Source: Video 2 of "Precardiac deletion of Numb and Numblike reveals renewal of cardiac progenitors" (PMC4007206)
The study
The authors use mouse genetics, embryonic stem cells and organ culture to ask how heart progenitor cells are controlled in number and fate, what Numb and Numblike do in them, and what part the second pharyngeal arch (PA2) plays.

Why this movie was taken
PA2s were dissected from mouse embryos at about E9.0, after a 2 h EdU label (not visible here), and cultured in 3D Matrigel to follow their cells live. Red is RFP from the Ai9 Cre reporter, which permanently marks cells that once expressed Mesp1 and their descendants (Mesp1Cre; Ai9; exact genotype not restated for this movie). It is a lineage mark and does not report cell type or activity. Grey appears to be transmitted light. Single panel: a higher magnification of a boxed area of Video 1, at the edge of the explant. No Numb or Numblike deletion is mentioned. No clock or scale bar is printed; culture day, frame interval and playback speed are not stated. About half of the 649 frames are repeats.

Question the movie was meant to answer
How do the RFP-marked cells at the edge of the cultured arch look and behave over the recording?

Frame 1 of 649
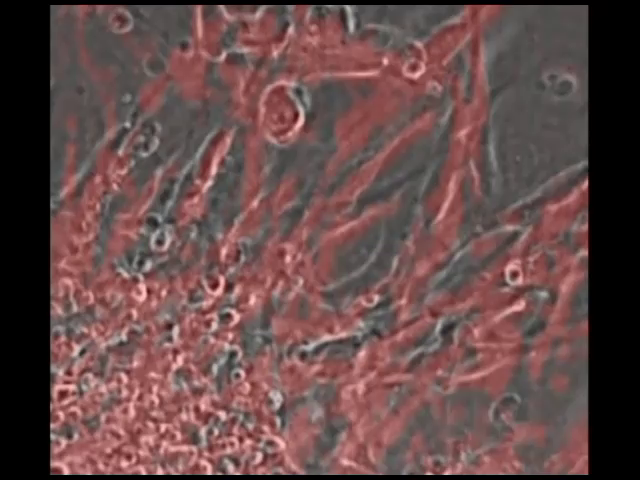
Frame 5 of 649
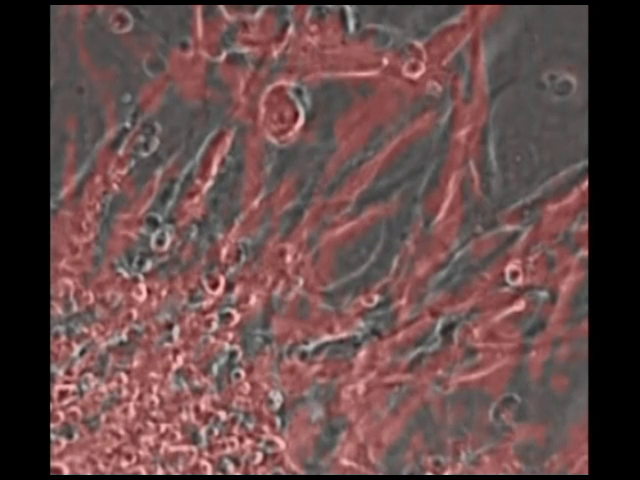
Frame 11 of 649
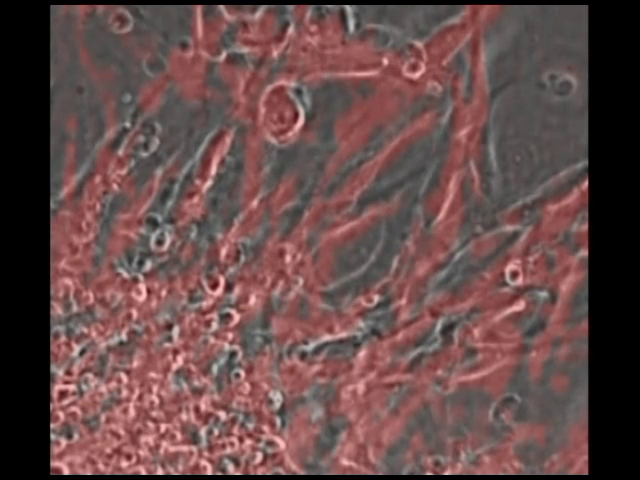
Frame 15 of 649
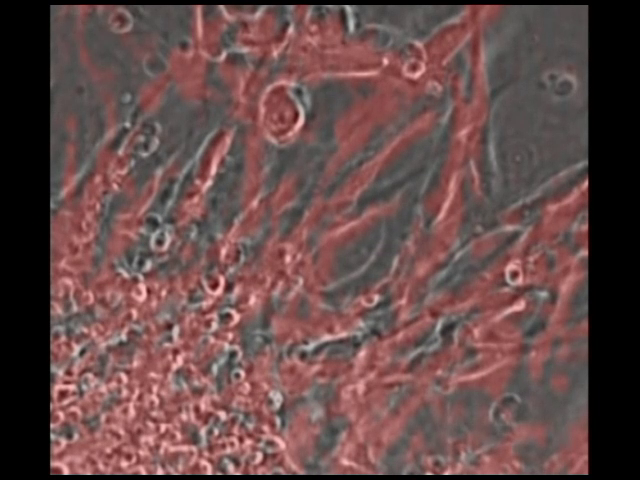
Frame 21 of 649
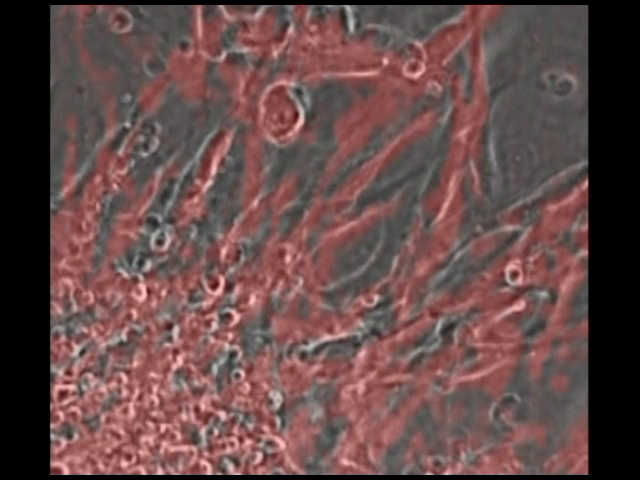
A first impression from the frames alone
The beating centre appears to lie in spread cells outside the packed arch tissue, and it pulls the mass outward. The notes measured both sides of the fringe converging on a mid-fringe spot. The mass edge moves toward that spot about half as far, and movement fades deeper in the mass. This argues against contraction of the packed core with the fringe tugged passively. One possible reading is that Mesp1-lineage cells become contractile once they leave the dense, progenitor-holding arch environment, or once they are stretched and attached to matrix. The displacement pattern is measured. That arch signals restrain differentiation is known from other work. The link between leaving the mass and contracting is inference, and beating cells in the thick mass could be hidden by poor contrast or stiffness.

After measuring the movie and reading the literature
Beating shortens cells outside the packed arch tissue
In one corner of one cultured embryonic arch, each beat shortens a band of spread-out cells at the edge and tugs the packed tissue outward; the paper already reports that cells beat after leaving the arch.

The second pharyngeal arch supplies progenitors to the outflow tract and right ventricle. In this movie a corner of a cultured arch beats, and the question is whether the packed tissue or the cells that crawled out of it do the shortening. What the movie cannot test comes first: force, the identity of the shortening cells, contraction hidden in or under the mass, and why cells became contractile. It is one field of one explant.

Within that field the observation holds. The left fringe moves right by 1.2 px, the right fringe left by 1.7 px, and the mass edge outward by 0.8 px, in 32 of 32 cycles, against a noise of about 0.03 px. The rhythm is so regular that a replayed loop is likely, so these cycles are not independent beats. All 108 sampled sites in the mass and 123 of 128 in the fringe move toward one point among spread cells; five move away. Shortening peaks at 2.4 to 2.8% in the fringe, while the mass is on average slightly stretched. A 0.5% contraction planted in the mass would have been seen, but the real minimum there, -0.06 to -0.15%, exceeds the null, so weak local shortening remains possible.

In the 2D culture of Video 3, tissue beside the explant and at its neck moves outward in 9 of 9 cycles; the explant edge does so weakly in 8 of 9, and three of the monolayer points do not move clearly. The repeat is therefore partial.

Other results cut against a stronger reading. The red layer follows the beat at a fifth of the expected amount, while grey texture follows fully, so RFP in this file does not identify the moving cells. The shortening band touches the mass edge. Strain is not force, and isometric or out-of-plane contraction would be missed.

That cells become contractile once they leave the arch is not new. The paper says migrated RFP+ cells contracted by day 4, labels Video 2 as beating myocytes at a migrating edge, and concludes that progenitors differentiate as they exit. Its figures place the beating area and cTnT outside pa2 and draw the same model. PA2 cells or their medium lower the cTnT fraction, and Myh6-GFP appears within a colony after PA2 cells are removed; this favours a soluble signal over stretch. The Insight article repeats the story. What remains is a modest mechanical detail: here the outgrowth shortens and the packed tissue is carried.

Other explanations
1) The packed core contracts and the fringe is tugged passively. Against: 108 of 108 mass sites move outward and mass shortening is at most -0.06 to -0.15%. 0.05 for the visible corner; the rest of the core is out of view.
2) Contractile cells also lie inside or under the mass, isometric or out of plane. For: strain is not force; the shortening band reaches the mass edge; the mass minimum exceeds the null; PA2 feeders reduce but do not abolish cTnT+ cells (4.9% against 15.3%). Against: nothing visible in plane. 0.35 as an addition to the main explanation.
3) Artefact of compression, focus, drift or loop. Against: controls, opposite directions within a frame, still lower-right field. 0.02 for the motion; the loop does remove evidence on constancy.
4) Reversed polarity (the brief state is relaxation). Against: only 18 to 25% of time above half amplitude. 0.05.

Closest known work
PMC4007206 (passages and figures opened) is the nearest: same explant, same conclusion that migrated cells contract and that cells differentiate on leaving PA2. What is left as new is only the 2D strain map and the outward direction of pull in one field. PMC4007203 (opened): Insight article restating that PA2 cells migrate out and become cardiomyocytes and that removal from PA2 cells releases differentiation; no mechanics. PMC3984432 and PMC6895104 (abstracts only): image-correlation displacement or strain of beating cardiomyocytes; method precedent, no arch explant.

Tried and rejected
Frame differencing had regular spikes, probably compression keyframes, and was replaced by PCA plus phase averaging. Conduction delay: waveforms overlap at about 10 kept frames per cycle, so no claim is made on where the beat is electrically initiated. The synthetic control crashed on a print format in a check and was rerun in a check. The Video 3 grid had large tracking errors in blank areas; only textured points were used, then checked cycle by cycle. Literature searches found nothing closer than the source.

